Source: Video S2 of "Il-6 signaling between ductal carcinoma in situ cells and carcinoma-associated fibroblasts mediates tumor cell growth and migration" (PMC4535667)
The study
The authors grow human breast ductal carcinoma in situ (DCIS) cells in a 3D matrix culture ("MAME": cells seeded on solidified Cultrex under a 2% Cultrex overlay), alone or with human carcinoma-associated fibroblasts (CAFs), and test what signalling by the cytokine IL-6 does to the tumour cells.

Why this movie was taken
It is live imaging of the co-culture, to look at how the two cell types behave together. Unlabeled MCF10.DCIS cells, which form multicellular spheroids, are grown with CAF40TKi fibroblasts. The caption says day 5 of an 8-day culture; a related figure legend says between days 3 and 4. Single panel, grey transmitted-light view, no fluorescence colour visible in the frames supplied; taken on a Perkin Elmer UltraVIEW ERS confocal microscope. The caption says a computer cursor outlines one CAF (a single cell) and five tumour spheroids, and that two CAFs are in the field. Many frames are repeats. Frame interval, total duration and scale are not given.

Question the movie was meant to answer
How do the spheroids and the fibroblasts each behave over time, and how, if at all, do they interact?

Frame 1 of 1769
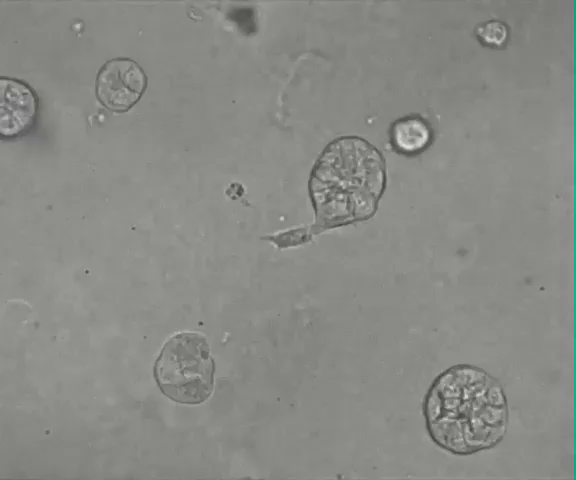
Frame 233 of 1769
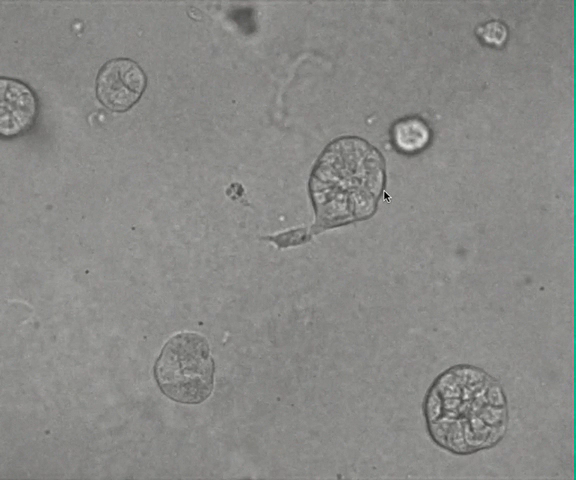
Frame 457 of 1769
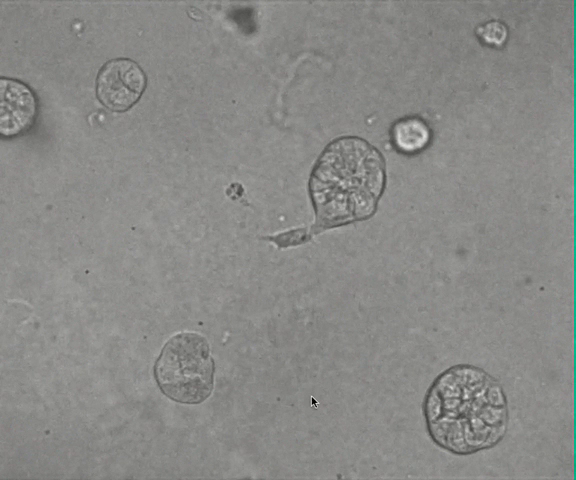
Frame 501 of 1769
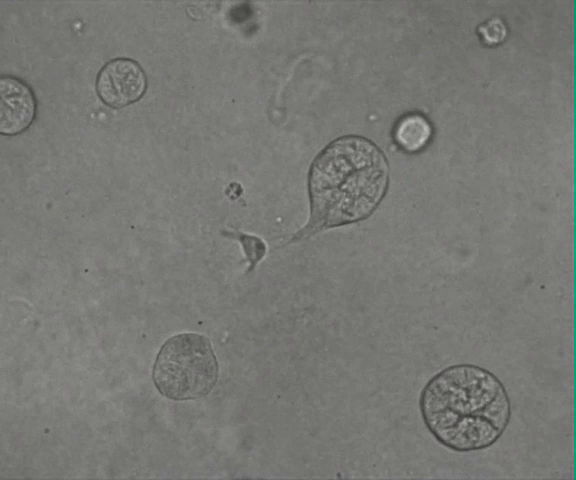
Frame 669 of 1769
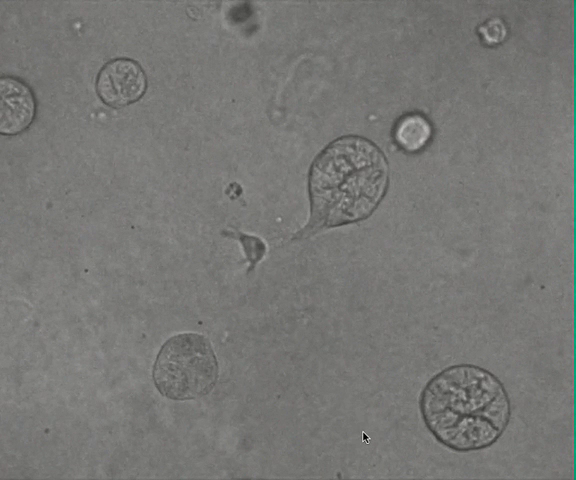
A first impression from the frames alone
The cell leaving the central spheroid extends into, and parks in, the place the CAF vacated. Seen: at frame 1 the spindle-shaped CAF lies just off the lower corner of the spheroid. By 501 it has left. The protruding cell then extends along the same line (501-805), and after rounding it re-extends along it (901). From 945 to 1397 the front cell's body overlaps much of the CAF's starting position, and its tip advances little further. The earlier notes compared its direction with the CAF's current position, not with the CAF's earlier footprint. Established knowledge: fibroblasts can leave proteolysed or aligned matrix tracks that other cells use. Inference: a conditioned track may explain both the direction and the stopping place without any attraction to the CAF. This is one example, and the front cell could itself be the second CAF.

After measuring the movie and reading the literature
Tumour cell first enters fibroblast's spot, then overshoots
In the one case filmed, after a fibroblast left a tumour ball a cell from the ball pushed into the spot it had left, rounded up, stretched out again past that spot and settled mostly outside it; why it took that route is untested.

The test this idea needs, many CAF departures with labelled cells and matrix, cannot be run here. There is one departure in one movie (1 of 1); the replay is the same event. What follows describes that event, not a rule.

The finding says a cell leaving the central spheroid extends into, and parks in, the place a fibroblast (CAF) vacated. The first half is supported; the second is largely contradicted.

At the start the CAF lies at a pointed corner of the spheroid and appears to touch it. As it withdraws the corner elongates. About half to two thirds of this first protrusion lies in the CAF's old outline, under 3 of 3 registrations, though it fills half of that outline at most. Its net heading, +16 degrees, is nearer the footprint axis (-2) than the CAF's current position (-13); 2 of 3 steps agree and the last, +31, does not. Because the corner was already drawn out there, contact alone can explain the entry. Threads between the parting cells are visible but not above background.

The tip cell rounds, and two cells in line follow; division is inferred. The second extension runs at +26 degrees overall, with the CAF then at +20; 5 of 5 steps lie nearer the CAF's bearing than the footprint axis, one narrowly. The tip passes the CAF's old far end by 17-21 px and later 23-36 px. At 1588-1621 a fifth to a third of the settled cell is inside the footprint, and its centre lies 27-32 px beyond the CAF's. Overlap at the very end is unmeasurable because gel landmarks diverge. Late tip gain is small, 12-16 px from 1540 to 1621. The CAF later reaches back to the front cell's tip.

So the footprint does not explain the stopping place. Track, contact and attraction remain possible causes, and none is tested. The front cell could be a CAF.

No other movie shows a CAF leaving (0 of 3). The CAF-free one shows no long protrusion by eye; the automatic check failed.

The paper uses the movie to say the CAF leads the spheroid and shows a still in Fig 4c. Figs 1-3 and 6, S2-S5, S9 and Table S1 were not opened. The nearest known result is PMC10431708: cancer cells following tracks left by CAFs. New here is only one measured entry and overshoot, so I rate it a modest new case of a known kind.

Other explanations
1. CAF-conditioned matrix or membrane track (first reader). For: entry in 1 of 1 departure; known elsewhere; DQ-collagen signal in CAF-like areas (Fig 5). Against: second extension is 28 deg off the footprint axis in net heading, overshoots by 17-36 px, does not follow the CAF's dip (CAF centroid y 243-250); no trail above background (peak-to-trough about 12, random-line 99th percentile 13). A trail further along the CAF's later route is not excluded. About 0.2; stopping in the footprint is contradicted.
2. Attraction to the CAF's current position. For: 5 of 5 second-extension steps nearer the CAF's bearing; transwell migration to CAF medium (S7). Against: net first heading misses the CAF by 29 deg; one track; the CAF moved on while the front cell stayed. About 0.2.
3. Front cell is a CAF, not a tumour cell. For: final dark spindle resembles the CAF; no labels. Against: the protrusion is pale and continuous with the spheroid before rounding, and another dark elongated body lies at the top edge. About 0.2, cuts across the others.
4. Drift or replay artefact. First-entry result holds in 3 of 3 registrations; the end-of-movie overlap does not. The gel speck itself shifts by 6 px at 1588 and 14 px at 1768 and may be pulled by the cells.

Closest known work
Nearest opened: PMC10431708. Migrating CAFs leave membranous tracks from retraction fibres that cancer cells adhere to and follow, a 'spatial memory'. Same idea; differs in labelled MDA-MB-231 cells on glass and in collagen, not a DCIS spheroid in Cultrex. Source PMC4535667 (opened): same movie, CAF leads. PMC4782997 (opened): adenoid cystic carcinoma cells follow the CAF track into Matrigel; endpoint images. PMC8375131 (opened): breast cancer cells directly follow fibroblasts from spheroids; its introduction cites the E/N-cadherin pulling alternative. PMC7600195 (opened): fibroblast-guided 3D migration, attraction rather than track. PMC6342997 (search result only, not opened): cancer cells on fibroblast protrusions. Left as new: one unlabelled event, with measured entry and then overshoot of the vacated position.

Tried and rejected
Automatic spheroid outlines against S3: failed (merged objects, low solidity on visibly round spheroids), not used. Thread and trail profiles: within the random-line range, so reported as seen only. End-of-movie overlap: registration-dependent (0.00-0.40). Random-sector null: not run, since the corner already pointed at the CAF. 'Turns only after rounding': dropped, because the 1471-1486 step was already +31 deg. Earlier figure of 5-15 px for late tip advance: corrected to 12-16 px (1540-1621).

